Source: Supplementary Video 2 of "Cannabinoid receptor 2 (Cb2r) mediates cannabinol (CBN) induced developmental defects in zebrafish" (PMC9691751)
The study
The authors expose wild-type zebrafish embryos (Tubingen Longfin strain) to cannabinol (CBN), an oxidative metabolite of THC, during gastrulation only (5.25 to 10.75 hours post fertilization). They then wash it out, let the embryos develop in fresh egg water, and examine body form, heart, motor neurons, swimming and hair cells. They also ask whether the cannabinoid receptors Cb1r and Cb2r are involved, using receptor blockers.

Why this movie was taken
It is one of three recordings of cardiac activity. This one is an embryo treated with 3 mg/L CBN, with no receptor blocker; the companions are a vehicle (methanol) control and an embryo given CBN plus the Cb2r blocker AM630. Filmed at 2 days post fertilization at 10x magnification. Single panel, transmitted-light colour view; no fluorescent marker is mentioned. No clock or scale bar is visible, and the frame interval is not stated. The file has 910 frames. Whether this embryo was anaesthetised is not stated specifically.

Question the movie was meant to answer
What do the heart and its beating look like at 2 days in an embryo exposed to CBN during gastrulation?

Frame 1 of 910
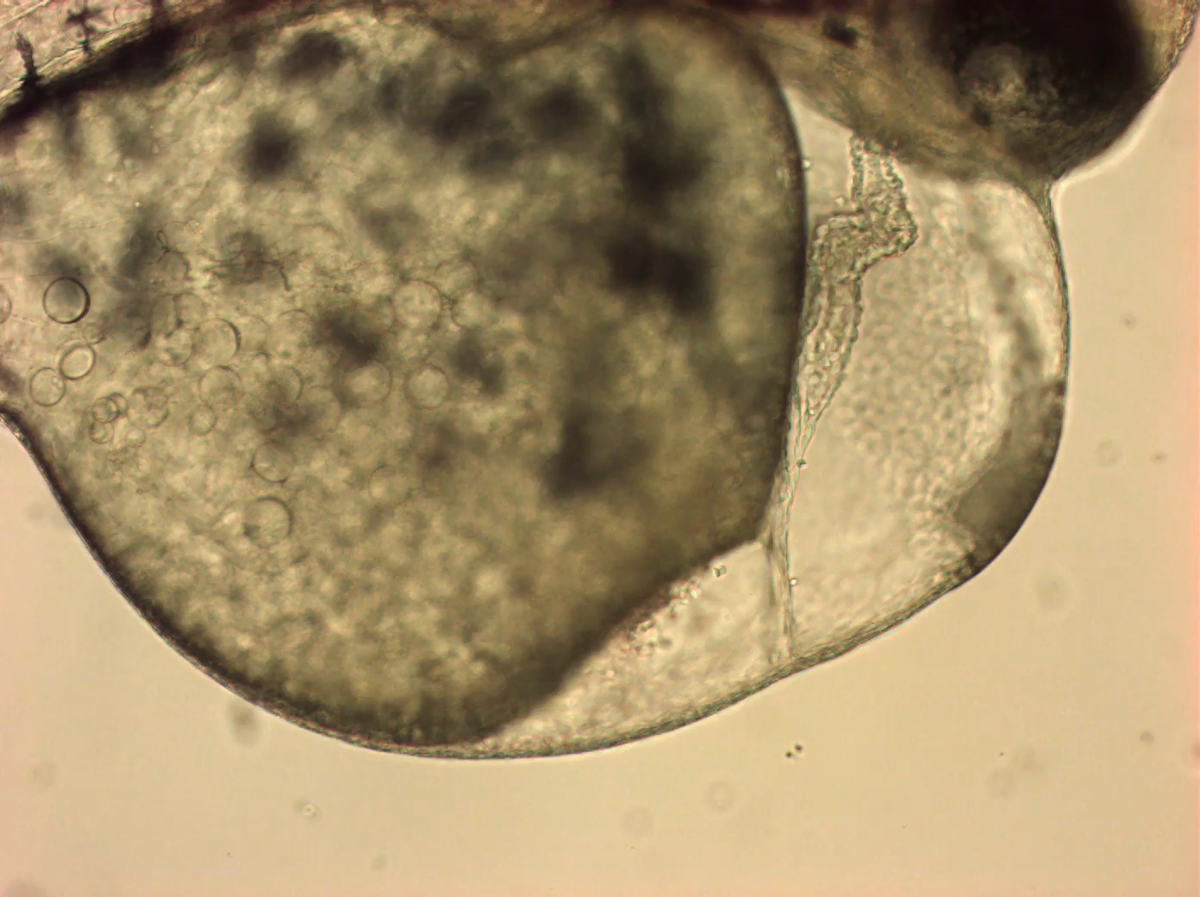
This is the heart of a 2-day zebrafish embryo, hanging in the fluid-filled pericardial cavity between the yolk and the head. Normally, venous blood crosses the yolk surface into the sinus venosus, where pacemaker cells start each beat. The atrium contracts, then the ventricle, pushing blood through the outflow tract toward the gill arches and body. By this age the tube has usually looped, with compact chambers side by side, beating roughly one and a half to three times a second depending on conditions (99 beats a minute in untreated 2-day embryos, PMC6043604). CBN was present only during gastrulation, when cardiac progenitors move into the anterior mesoderm, so the movie probes a lasting effect on a heart built after washout.

This embryo has severe pericardial edema: the cavity balloons ventrally and reaches forward beneath the eye. The heart is stretched into a thin, poorly looped strand along the front of the yolk. Its kinked, thicker end near the head is probably ventricle and outflow; the long part tapering toward the yolk is probably atrium and inflow. Small round cells, probably stalled blood, lie along the yolk beside a second fluid space. Stretching could result from the edema, while weak pumping could cause it; one still frame cannot separate these or show the beat.

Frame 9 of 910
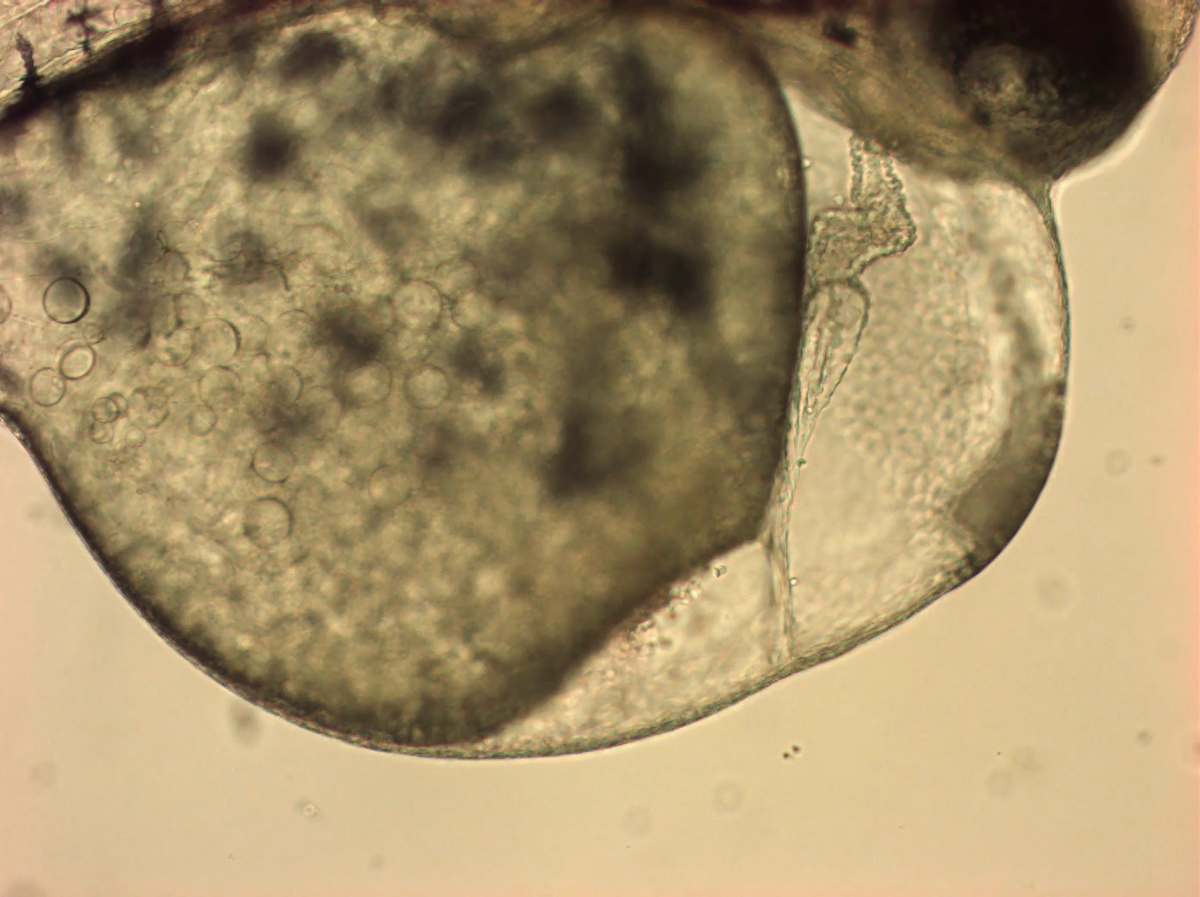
The heart is beating: its inflow segment, probably the atrium, changes shape within a few frames. The atrium is broadest toward its venous end at first, with a narrow sleeve running into the thicker ventricular end. Its widest part then travels to that junction, leaving a rounded, swollen end, a re-tapered venous half and a sharp notch that probably marks the atrioventricular canal. This fits a contraction starting near the venous pole and squeezing fluid toward the ventricle, but atrial refilling after a beat would look similar, so the phase is uncertain.

The presumed ventricle and outflow hold their shape for most of the interval. At its very end the atrioventricular junction begins to be drawn toward the head, probably the first sign of the ventricle's own contraction; part of one cycle cannot show how strong it is. Thin lines inside the atrium are probably endocardium, separated from the muscle by cardiac jelly. No stream of blood cells enters, and the cells along the yolk stay put, so movement of the wall is not yet evidence of effective pumping. The edema is unchanged, and the tethered atrium can still deform despite being stretched.

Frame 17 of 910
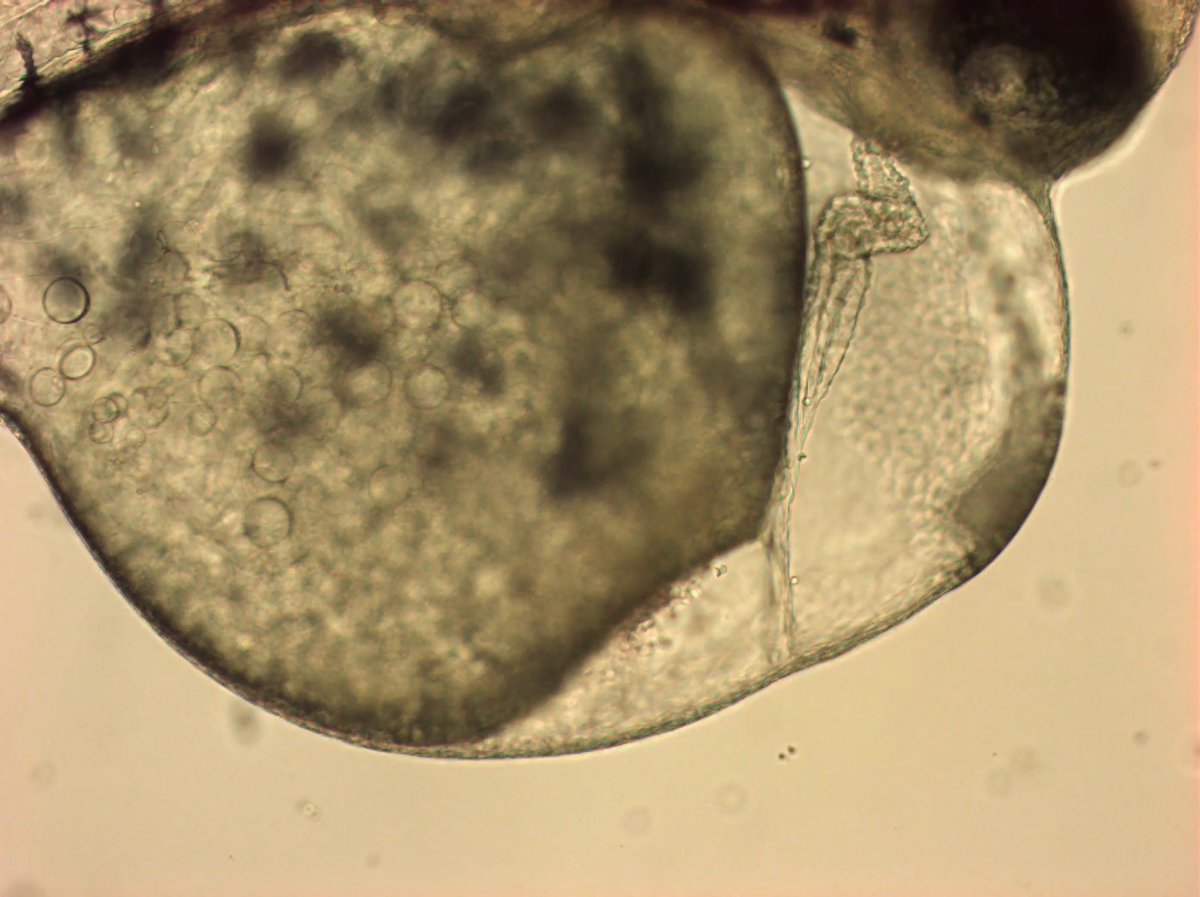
The presumed ventricle now shortens in full, so it does follow the atrium. The chamber becomes more compact and its bend toward the outflow sharpens, while the atrioventricular junction is drawn toward the head. Most of this happens early in the interval, with a smaller further folding afterward, as expected for a quick muscle contraction.

The atrium loses its rounded end and notch and becomes a longer, straighter sleeve. Because it is anchored at the yolk, the shortening ventricle probably stretches it, which in a normal heart would help it refill. Atrial elongation pushing the junction is less likely, since the ventricle itself compacts and the venous tip of the atrium is dragged toward the head as well. This order supports atrium-then-ventricle conduction, though one sequence does not establish a regular rhythm.

Still no blood cells visibly pass through either chamber, and those along the yolk remain in place. Contraction is therefore present, but useful output is not shown.

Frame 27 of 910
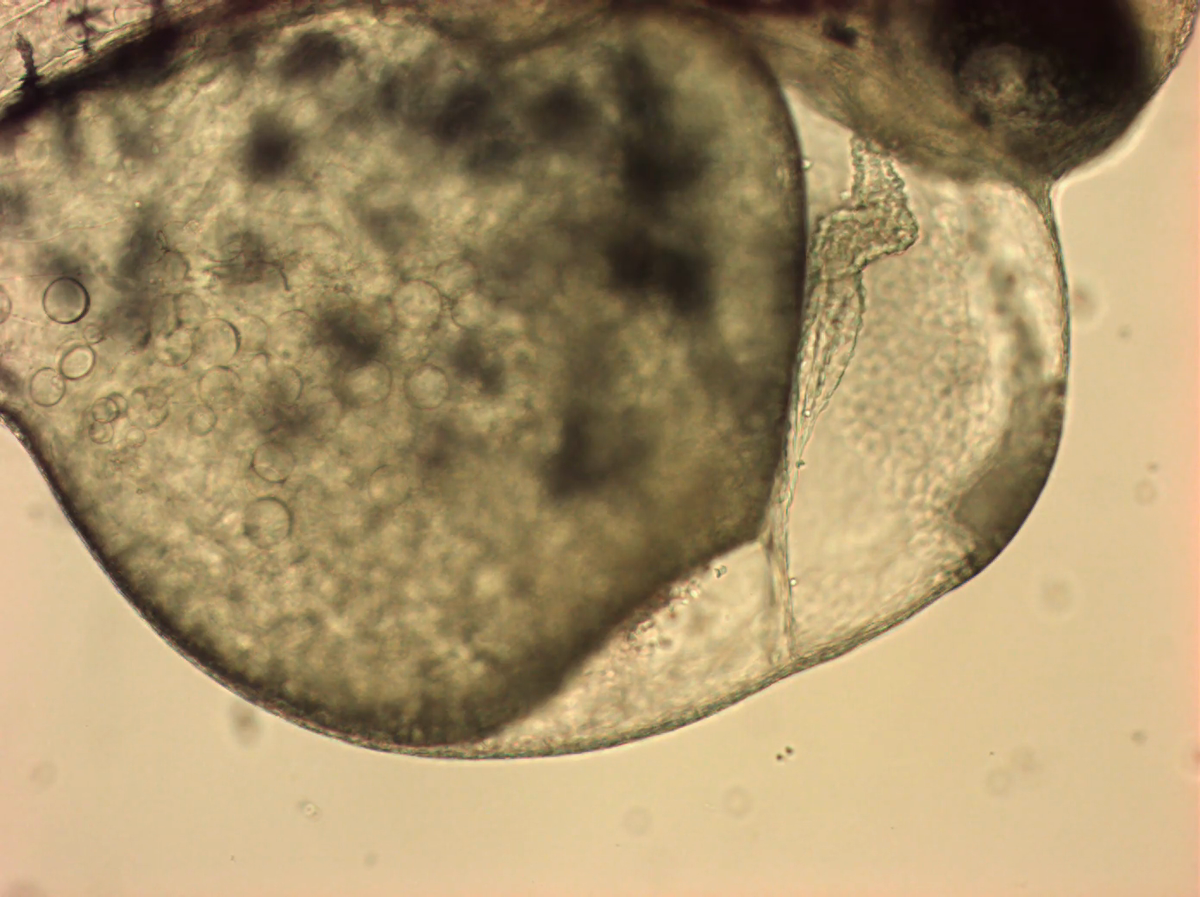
The ventricle is now relaxing. It stays compact at first, then lets go: its sharp bend opens, the chamber lengthens along the heart axis, and the atrioventricular junction slides back toward the venous end. Most of this happens mid-interval and then slows, as expected when calcium leaves the myocyte cytoplasm and the stretched wall recoils.

The atrium shortens as the junction returns. Its outer wall bows outward and its inner lining crowds together, so it is probably going slack, perhaps with some filling, rather than actively contracting. Small cells stuck to the inflow strand also shift toward the venous end, most near the heart and least near the strand's far attachment. This supports the earlier idea that the ventricle pulls on an elastic, tethered atrium with each beat.

The ventricle does not visibly balloon, and no blood cells enter it. Some of its relaxation may therefore be elastic recoil rather than filling with blood.

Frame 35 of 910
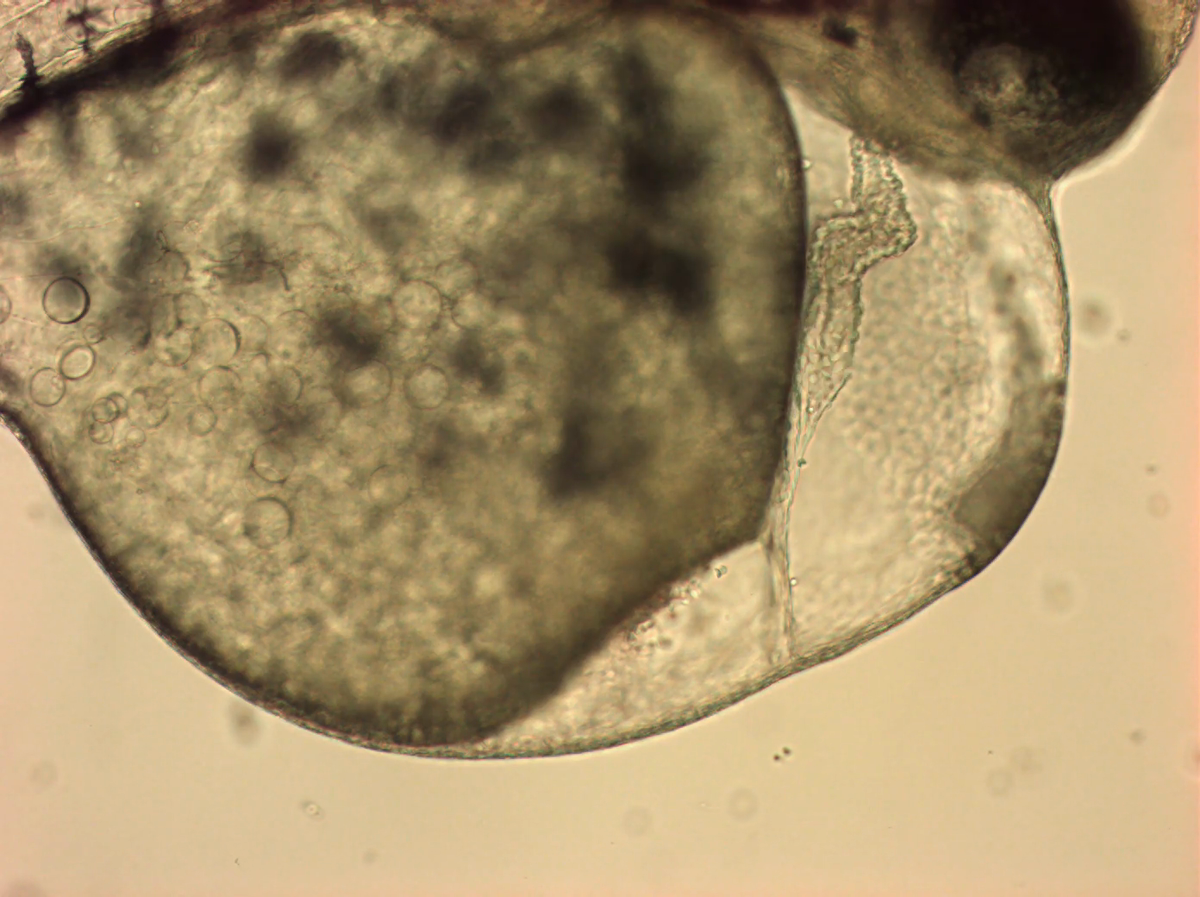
The heart rests briefly, then the atrium begins its next beat. In the first half of the interval both chambers hold nearly still, a diastolic pause once the ventricle has relaxed. Then the venous half of the atrium changes abruptly: its gradual taper becomes a thick, blunt end, and the long folds of its lining give way to crowded cells.

The atrium shortens from both ends. The small cells on the inflow strand shift slightly toward the heart, while the atrioventricular junction slides the other way and tows the ventricle a little toward the venous pole without changing its length. The pull therefore comes from the atrium itself, as expected if pacemaker cells near the sinus venosus fire first and the neighbouring muscle shortens. Filling could also widen this end, but it would not draw the two ends together, and no blood cells arrive.

If so, the pacemaker and venous-to-arterial sequence still work in this stretched heart, and the ventricle should shorten next. Without a known frame interval, the pause cannot be called slow.

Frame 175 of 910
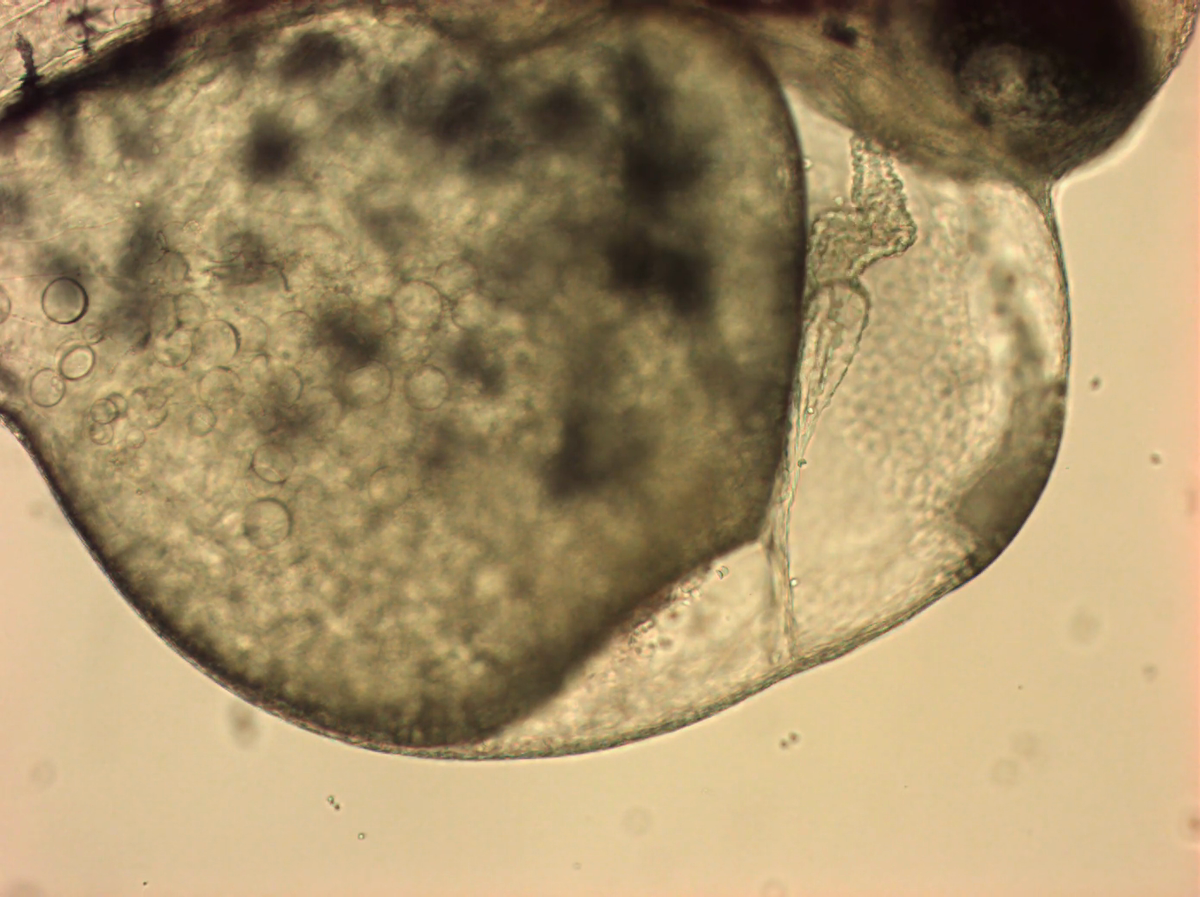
The heart keeps a steady, conducted beat without visible output. The state at the current frame, with the atrium swollen against a sharp notch, also appeared at frame 9 and again one beat before now. One full beat takes about 33 frames, and the earlier phases fit that period, so the rhythm is regular over these beats. Without the recording speed, this cannot be turned into a heart rate.

This beat settles the doubt at frame 9. The atrium's venous half broadens and its cells crowd first as the whole atrium shortens by about a tenth; then a clear bulge moves to the atrioventricular junction, where the ventricle takes over. The bulge therefore belongs to atrial contraction, not refilling, probably driven by impulses spreading from venous-pole pacemaker cells.

The bulge looks free of blood cells, so it is probably plasma or cardiac jelly, perhaps wrapped in shortened muscle, and the ventricle does not visibly lengthen or swell as it arrives. Edema, stretching and the stalled cells along the yolk persist, pointing to poor filling or chamber shape rather than lost excitation.

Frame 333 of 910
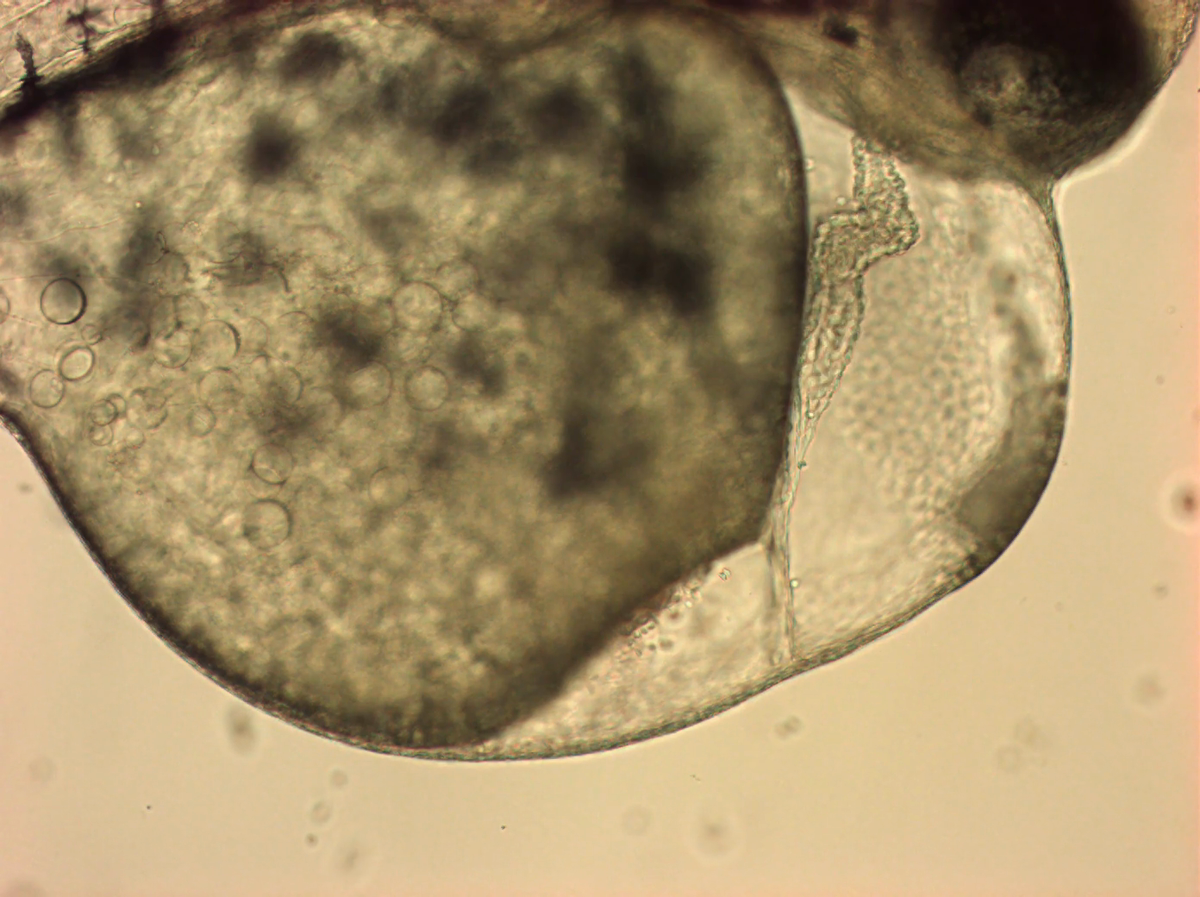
The heart's working state has not visibly changed over several more beats. The atrium still broadens and crowds from its venous half, bulges toward the atrioventricular junction and hands off to the ventricle, with the cycle again about 33 frames long. Each ventricular stroke also moves the heart as far as the one before, so there is no sign of fatigue or block.

This beat also shows the ventricle's timing: it shortens quickly, stays compact for about a quarter of the cycle, then lengthens again. Such a hold fits the long action-potential plateau of ventricular muscle, which keeps calcium high, though calcium is not imaged here.

Blood cells still do not cross the chambers, and those beside the yolk stay where they were, so the beat mainly tugs the heart along its tether. The edema neither grows nor drains visibly. Zebrafish embryos can survive for several days without circulation (PMC7554775), presumably on oxygen diffusing through the skin, which probably lets this muscle keep working.

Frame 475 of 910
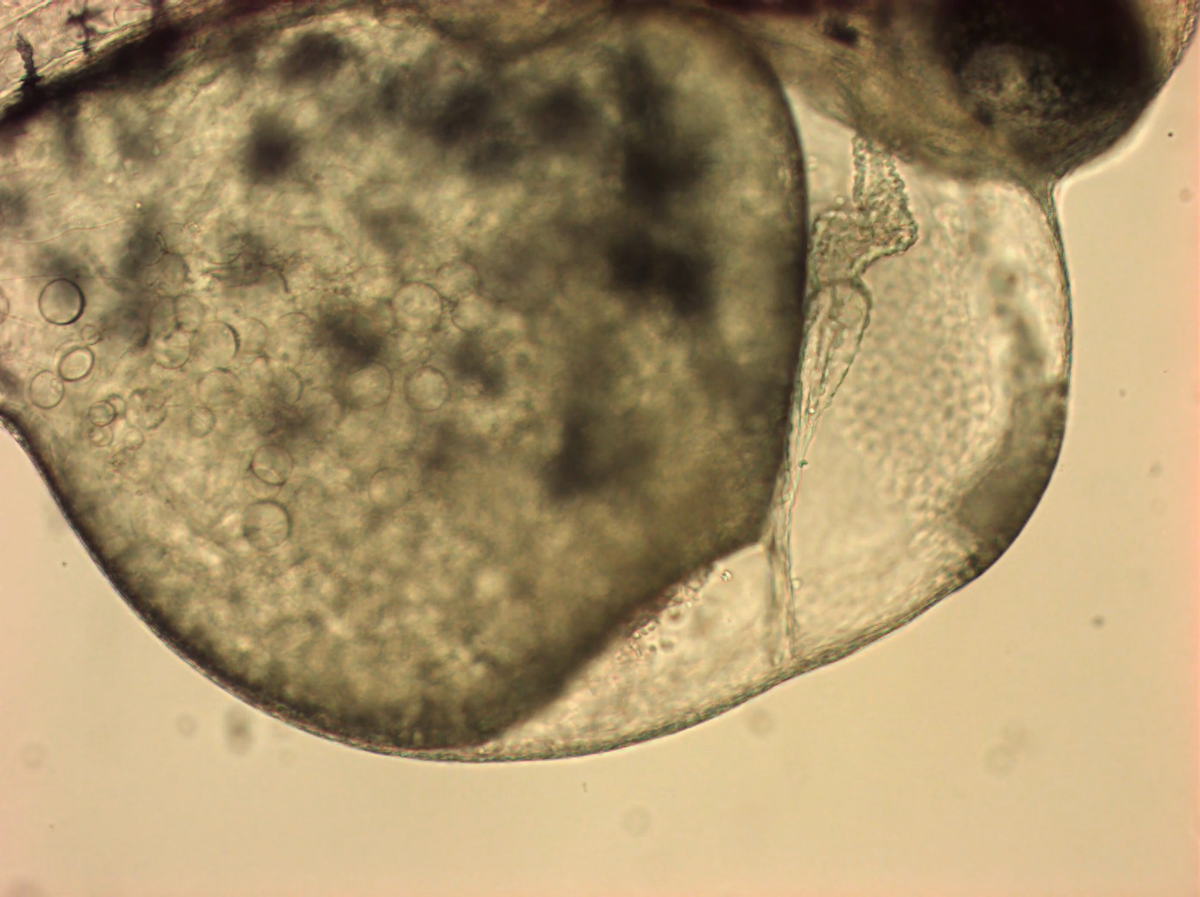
The heart is still in the same state: a regular, conducted beat in a stretched, edematous chamber with no visible output. The atrial bulge returns to nearly the same form as at frame 175, 300 frames earlier, which fits about nine beats of 33 frames. Nothing suggests drift or a dropped ventricular beat in the cycle just followed, so pacing probably remains stable.

This beat shows what may happen to the displaced fluid. The atrium's widest part moves from mid-chamber to the atrioventricular junction within a few frames. When the ventricle shortens, the bulge disappears and the atrium is pulled long again, yet the ventricle has not visibly swollen beforehand. Some fluid may therefore slosh back along the atrium, since mature valve leaflets are normally not yet present at this age; a small forward flow of clear plasma remains possible. Blood cells still rest beside the yolk, and the edema is unchanged.

